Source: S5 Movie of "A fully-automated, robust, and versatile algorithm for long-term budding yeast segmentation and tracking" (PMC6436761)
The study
The authors develop a computer algorithm that finds the outline of each budding yeast cell (Saccharomyces cerevisiae) and follows it through time-lapse images. They try it on several imaging conditions and cell treatments.

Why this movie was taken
It is one of a series with 0, 3, 6, 9 or 12 nM mating pheromone (α-factor); this one is 6 nM. The cells (cln1 cln2 cln3 strain) lack two G1 cyclins, and the third, CLN2, is under a MET3 promoter. They grew in a microfluidic chamber at 25°C in SCD medium for 1 h, then in SCD with α-factor and 10X methionine, given to arrest the cell cycle, for 5.5 h. Phase contrast, 63X objective, one image every 1.5 min; the printed clock runs from 1.5 to 388.5 min. Right: phase image alone. Left: the same image with the algorithm's outlines, colours marking individual cells; the colours are not fluorescence. The algorithm works backwards from the last image. No scale bar is given.

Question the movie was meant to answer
What do the cells look like over time before and during pheromone exposure, and how do the computed outlines compare with the visible cell edges?

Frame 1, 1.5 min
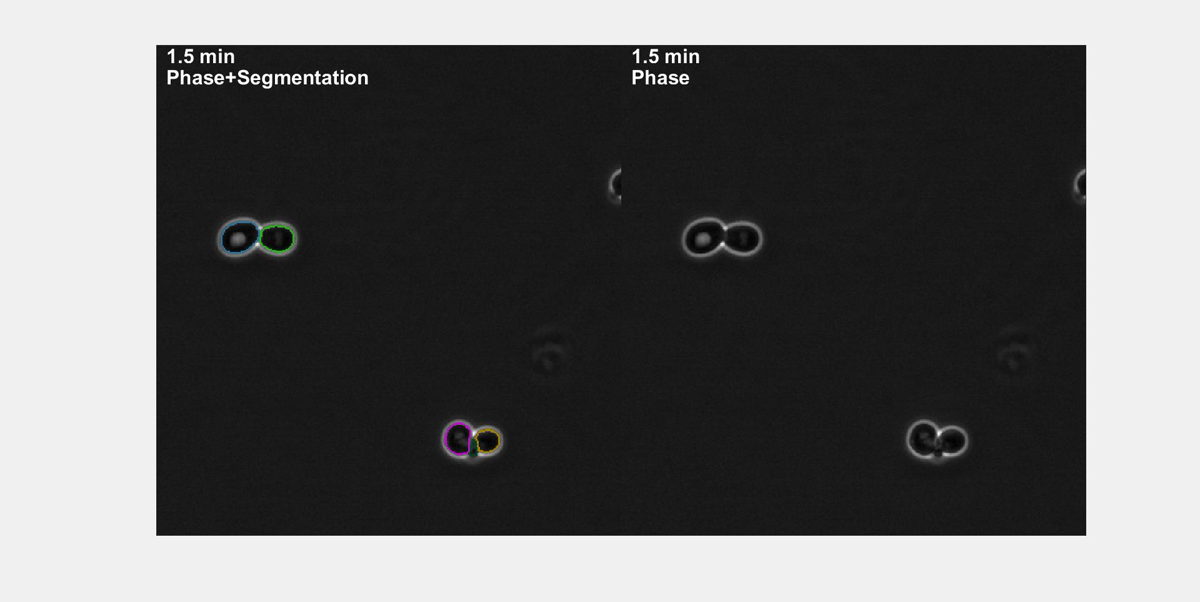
These budding yeast are still cycling in pheromone-free medium, where the MET3 promoter should be on and supply CLN2, their only G1 cyclin. Cln2 with the kinase Cdk1 normally carries a cell through Start, into budding and DNA replication. After 1 h, methionine will shut CLN2 off and hold cells in G1, while 6 nM α-factor should bind the receptor Ste2. In other work, that receptor's G protein activates a MAP kinase cascade and steers Cdc42, actin and secretion to one site, so the wall grows out as a mating projection (shmoo). The experiment thus separates arrest from pheromone dose and asks what shape the cells take.

For now growth looks like ordinary budding, with smooth, round to oval cells and no projection. One pair meets at a narrow neck, the smaller cell nearly as large as its partner, so it is probably a large bud or a newly divided daughter; phase contrast cannot show whether cytokinesis is complete. The paler round body in the larger cell is probably its vacuole. In the other pair, a tiny separately outlined body sits at the junction, probably a young bud. The outlines follow the large cells just inside their bright phase halos, but this small body's edge is uncertain.

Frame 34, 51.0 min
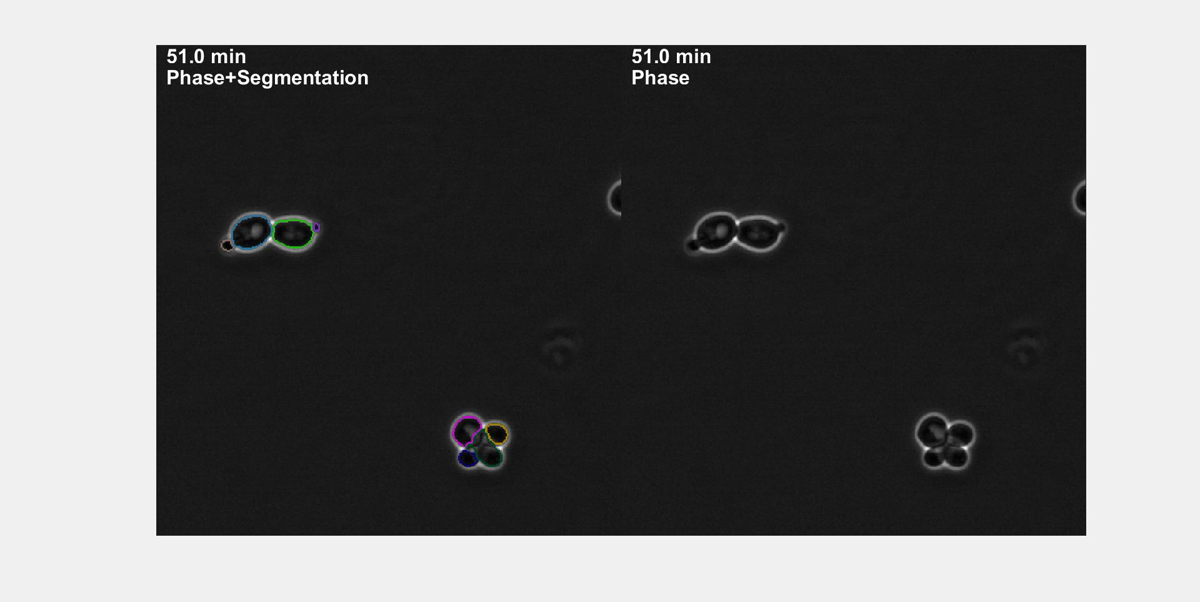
The cells are passing Start and putting on buds, as expected while CLN2 is still expressed in pheromone-free medium. In the separate pair, both cells enlarge for about 40 min without budding, then each makes a tiny bud at the pole farthest from its partner. The larger cell goes slightly first, already drawn out at that pole by 43.5 min. Two independent budding events mean these were two cells that had already finished nuclear division. Haploids usually bud beside the previous division site; far-pole budding is common in lab strains carrying a *bud4* defect, though this strain's background is not given.

In the cluster, the tiny junction body grew steadily, supporting its reading as a bud. A second appeared by 34.5 min and has nearly caught up, but phase contrast does not show which parent made each. Growth here probably runs mainly into the buds, through Cdc42-directed secretion, since the parents enlarge little. The outlines catch the new buds early but cut irregularly across the crowded centre.

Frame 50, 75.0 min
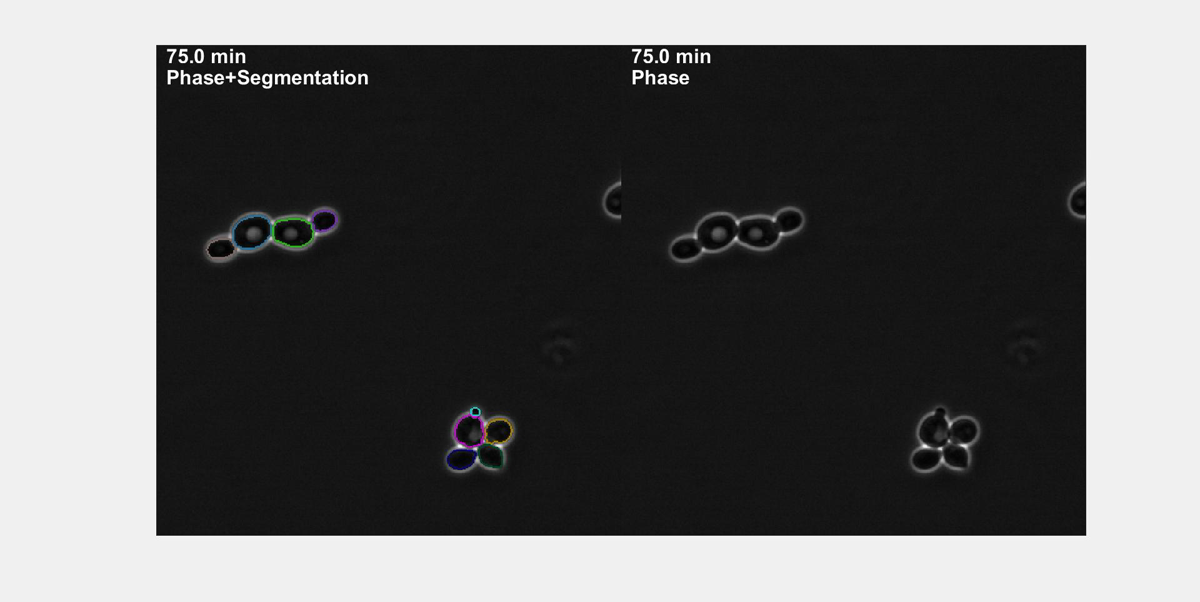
Cells that passed Start in pheromone-free medium are continuing their cycle although the switch to methionine and α-factor was due near 60 min. Start is normally a commitment point: once Cdk1 is active, losing Cln2 or receiving pheromone no longer stops budding. In the pair, both buds expand steadily through the switch into ovals while their parents change little, so secretion is probably still feeding the buds.

In the cluster, the largest cell bulges by about 69–70.5 min and carries a small, necked bud by 75 min. The neck favours a bud over a shmoo, and its timing suggests commitment before CLN2 shutoff or on leftover Cln2. A cell budding again should have finished its previous division, so one neighbour may be its daughter. The cluster also loosens in a single step between 73.5 and 75 min: cells that had overlapped at the centre now lie side by side. Such a step is too fast for growth, and the pair nearby keeps its arrangement, so a joint such as a cleaved septum probably gave way, perhaps with a push from flow. The lower cell's outline, which had spilled into the crowded centre, then fits better, and that cell is now drawn to a point at its free end. No clear mating projection is visible.

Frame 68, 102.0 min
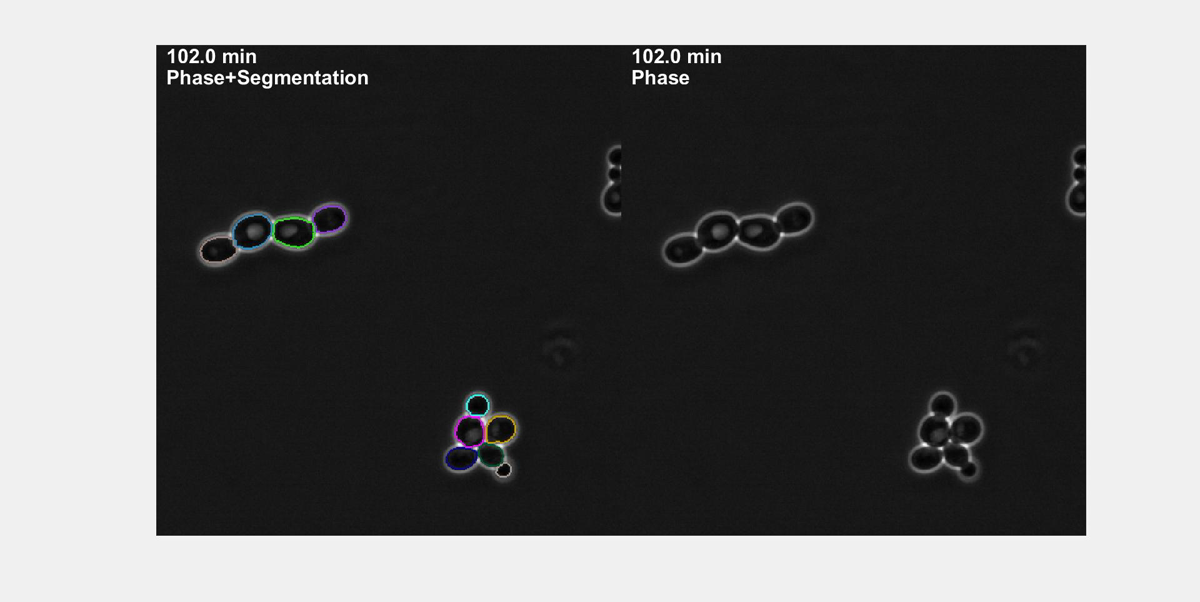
Cells are still budding well after the scheduled switch, so commitment to Start is outlasting the arrest signal. In the cluster, the necked outgrowth on the largest cell swells into a near-round daughter, confirming the earlier bud reading. The neighbour that was drawn to a point at 75 min forms a tiny bud there by 84 min, which then rounds up. Its narrow base and spherical growth argue against a shmoo, though the first pointed stage alone could not tell them apart. Because Cln2 is normally degraded within minutes, this late bud probably reflects Start passed near the switch, with a delay before emergence; slow medium exchange or promoter leak would also fit.

In the pair, both buds approach their parents in size while the parents barely change. Faint paler spots inside the buds are probably inherited vacuoles. Completed division cannot be seen. The cell at the field edge gains two small round neighbours, but cropping hides their origin. The outlines pick up the new cluster bud early. No clear shmoo has formed.

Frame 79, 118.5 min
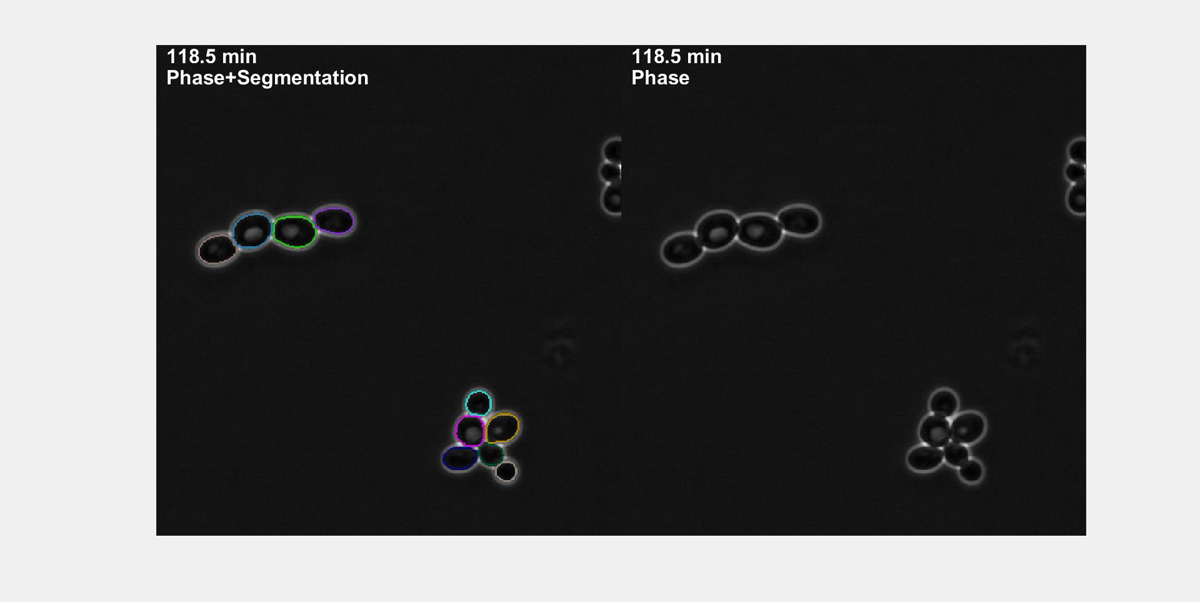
The late buds are still growing while the oldest ones appear to be finishing their cycle, so the population is draining into G1 rather than stopping all at once. In the cluster, the last bud to emerge widens by roughly half and stays round on a narrow base. Its parent barely changes, as expected if secretion is still directed into the bud.

In the chain, the bud on one end pivots about its junction after about 109 min, coming more nearly into line with its parent. This probably reflects septum digestion by daughter-specific enzymes such as chitinase, which loosens the joint after cytokinesis; flow or crowding could also turn it. The bud at the other end stays put.

The pivoting cell and the two outer cluster cells that carry no bud lengthen away from their neighbours, each by about 15–20%, with little gain in width. That could be early pheromone-polarised growth in G1 cells, but their ends remain broadly rounded, so ordinary oval growth is equally possible. The outlines follow the turn and the lengthening well.

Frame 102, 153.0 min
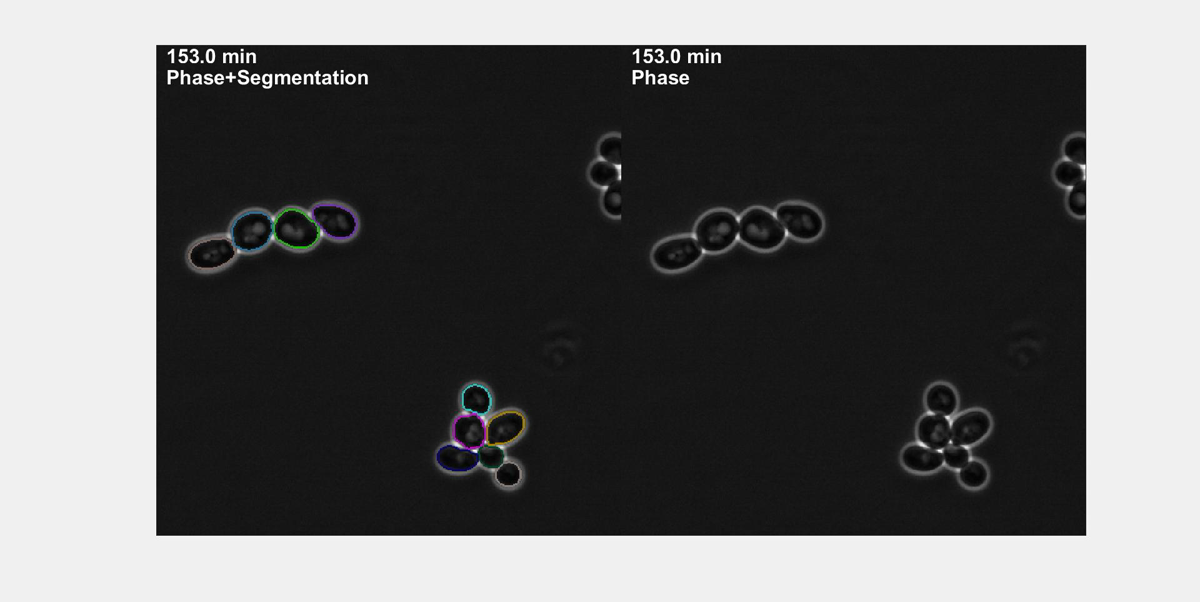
The cells now look arrested in G1 but still growing: no new bud appears in about 35 min, although the oldest buds are nearly parent-sized. This fits CLN2 shutoff plus pheromone, which block Start without stopping biosynthesis. Both outer cluster cells keep lengthening away from their neighbours, faster than they widen, which strengthens the case for polarised growth. The chain's end cell that had stayed put also lengthens by about a quarter. Their tips are still broad, so none is yet a clear shmoo. The last cluster bud enlarges more slowly and stays round.

Vacuoles remodel in several older cells. In a central chain cell, the single pale body stretches into a bean by about 130–136 min, then becomes several lobes; the largest cluster cell follows a similar course. Vacuoles normally divide to enter buds, but no new bud accompanies this. Pheromone signalling or a medium effect could be responsible, and phase contrast cannot separate true fission from lobing.

The chain cell that pivoted keeps turning, by about 20°, and now tilts against its broadening neighbour, so its joint is probably loose. It widens as much as it lengthens, which weakens the case for polarised growth in that cell. Outlines track growth well, but one cluster outline juts into the crowded junction.

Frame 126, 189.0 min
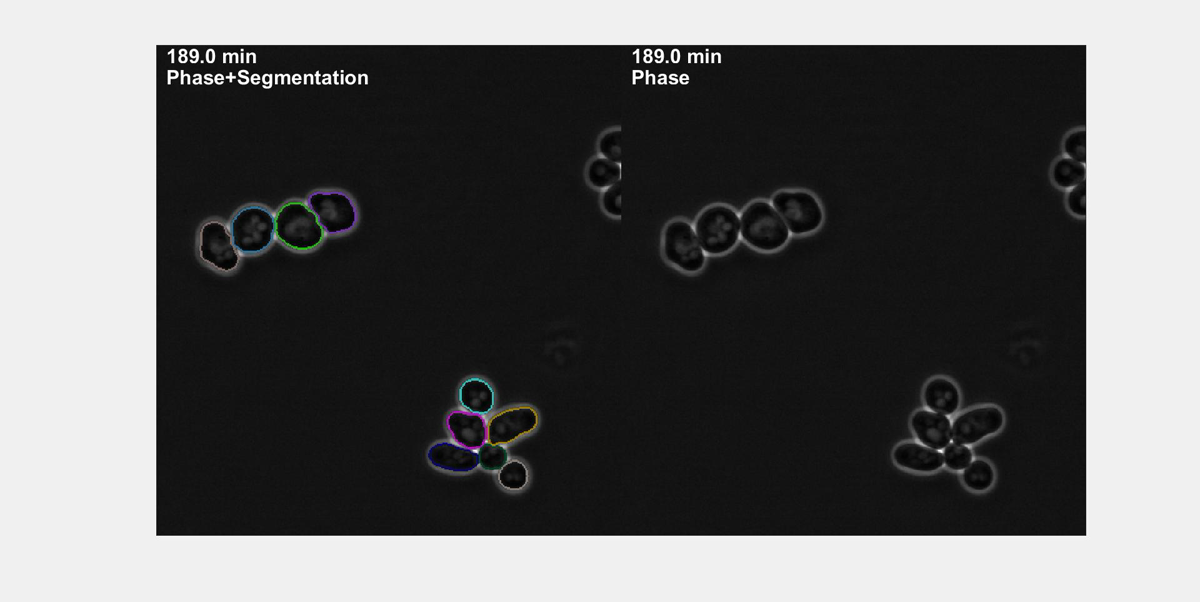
The arrested cluster cells are now growing along one axis, as expected if α-factor holds Cdc42 and secretion at one cortical site while CLN2 shutoff prevents budding. Two outer cells lengthen by about a quarter to a third with almost no gain in width, as broad, blunt lobes without a bud neck. This strengthens the polarised-growth reading, although neither has the narrow tip of a classic shmoo; in other work, intermediate pheromone doses give such elongated growth [PMC5546706]. The largest cluster cell also becomes angular toward its free side from about 180 min, perhaps a new growth site or crowding. The last bud stays round.

The chain behaves differently. The end cell that had pivoted now broadens more than it lengthens, so its earlier elongation was probably ordinary oval growth. The other end cell swings side-on to its neighbour between 169.5 and 171 min. That is far too fast for growth, so a weakened joint probably yielded to flow or contact, supporting completed division. It then looks bean-shaped, though the rotation may expose existing curvature. The pivoted cell also shifts abruptly between 175.5 and 177 min. Vacuoles remain multilobed without budding. The outline cuts off the swinging cell's far end from 166.5 to 169.5 min and fits again once it has turned, as expected when outlines are carried backwards across a sudden movement.

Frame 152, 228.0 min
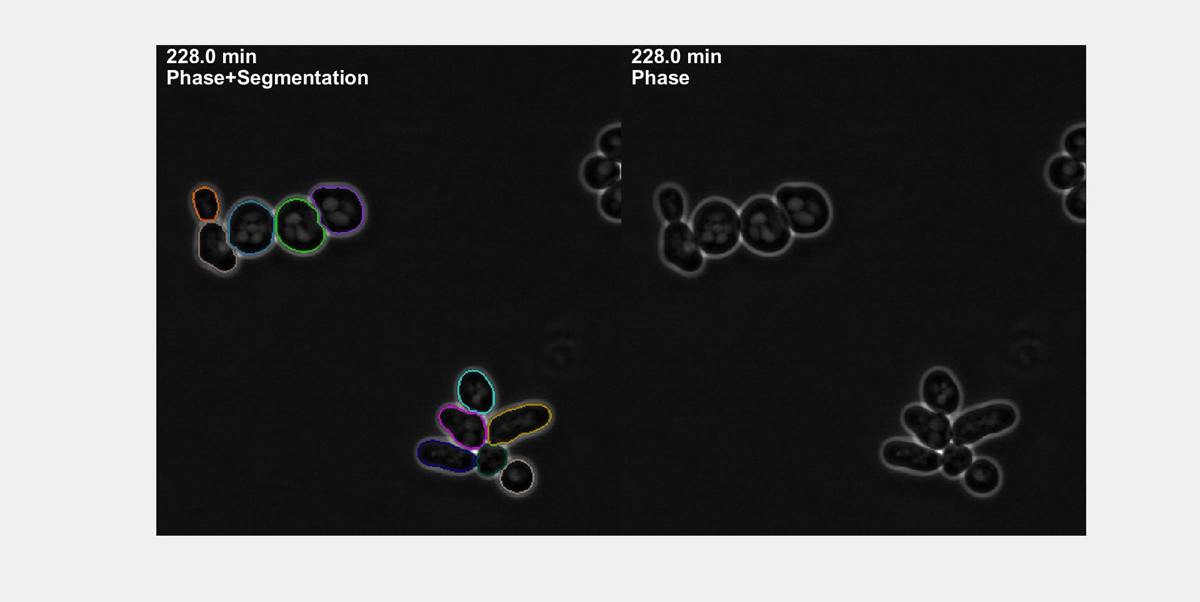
One end cell of the chain has escaped the arrest. Between 195 and 202.5 min it puts out a tiny body at one pole, which grows into an elongated oval by 228 min while the parent stops enlarging, as expected when secretion is redirected into a bud. The persistent narrow neck favours a bud over a shmoo. Coming about 140 min after the scheduled switch, it is too late for earlier commitment, so G1 arrest was not uniform as I had suggested. MET3 leak, or slow Cln-independent activation of Cdk1, could have carried this cell through Start. Its narrow shape suggests prolonged tip growth. Pheromone is not needed for this: in the 0 nM movie of the series, arrested round cells also bud late, from about 235 min, through similarly narrow outgrowths.

The other cells make no visible buds and mostly keep growing. The two elongated cluster cells lengthen further and stay blunt. The largest cluster cell turns its angular corner into a broad lobe, favouring a new growth site over crowding, and its round neighbour becomes oval. The last bud stays round. The other chain cells swell and stay broad.

The outlines catch the new bud early but notch one crowded chain cell at its contact.

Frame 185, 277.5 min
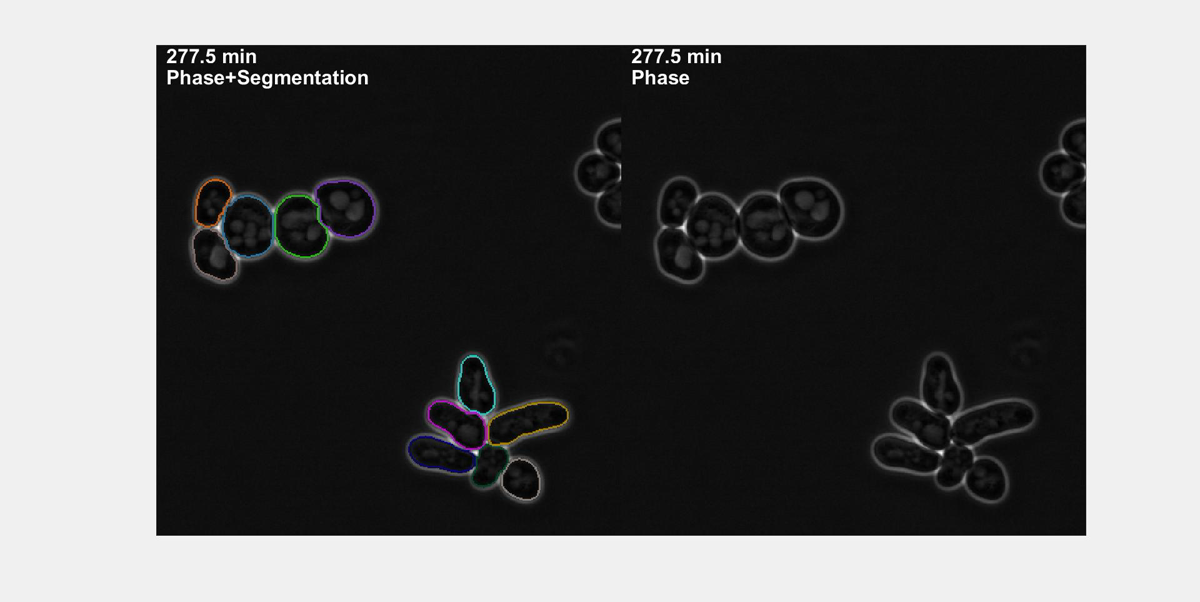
The cells from the two late budding events are now polarising too, well after the two elongated ones. The largest cell's daughter, oval at 228 min, tapers at its free end from about 253 min and is pear-shaped by 277.5 min. With a wide base and no bud neck, it is the closest yet to a classic shmoo, probably built by secretion narrowed to one Cdc42 site. The last-born bud, long round, becomes angular on its free side from about 261 min. Its parent, the small central cell, lengthens outward from about 240 min, so lateness is not simply youth. These cells probably had to finish the cycle they began around the switch before they could settle a polarity site. Of the older elongated cells, one keeps extending strongly; the other is slowing. Both stay blunt.

In the chain, the escaped cell's bud widens into an ordinary oval, so its tip growth was only a first phase. It tilts against a neighbour between 268.5 and 277.5 min, so its joint may be loosening. No further bud appears, so escape remains rare here. Its parent's vacuole becomes one large body around 235–245 min and later changes shape, so remodelling is not simply one-way fragmentation. Outlines capture the taper well.

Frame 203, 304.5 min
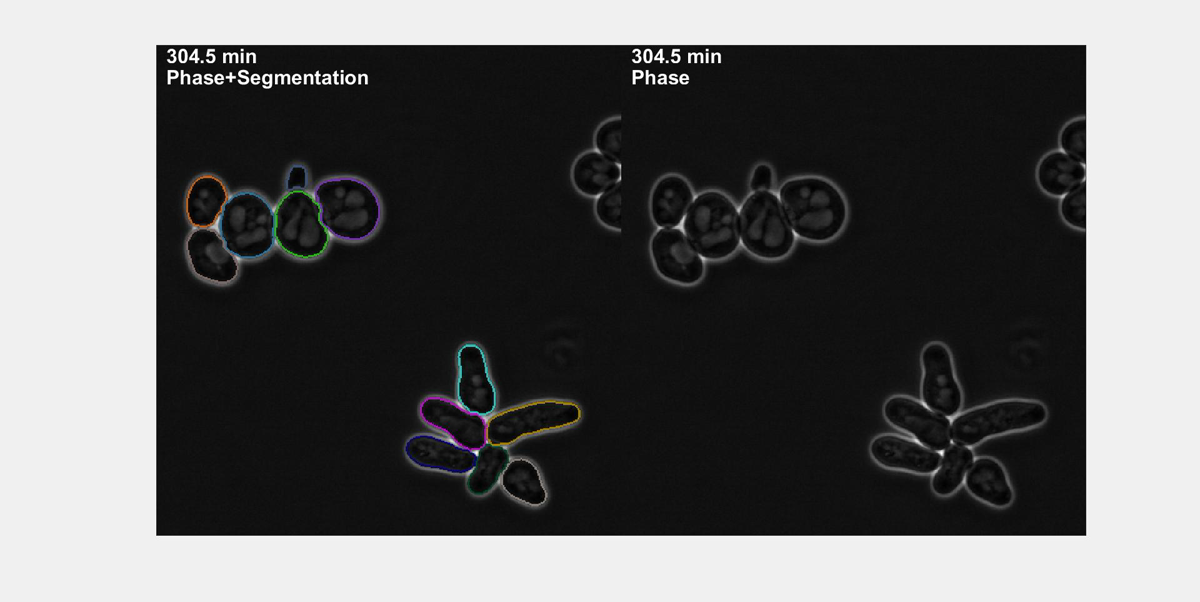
A second chain cell has apparently escaped G1 arrest, about four hours after the scheduled switch, so escape is less rare than I said. Beside its contact with the large end cell, this inner cell shows a faint bump by 291 min, which lengthens into a narrow finger by 304.5 min. Its sharply pinched base favours a bud, although an unusually thin projection cannot yet be excluded; the first escaped bud also began narrow before widening. The parent stops enlarging as the finger grows, again as if secretion had moved into a bud. MET3 leak or size-driven Cdk1 activation in this large cell could explain it. As the outgrowth extends, the parent's vacuole lobes stretch toward it, probably pulled along actin by Myo2 for inheritance, though none is visibly inside.

The cluster's cells remain unbudded and polarised. The pear-shaped daughter extends its projection into a longer, waisted shmoo, the strongest one tapers as it lengthens, and the last-born cell's angle becomes a broad projection. The other early-elongated cell gains only about 5% in length, so its polarised growth is nearly stopping. The outline catches the new outgrowth by 292.5 min, just after it is visible.

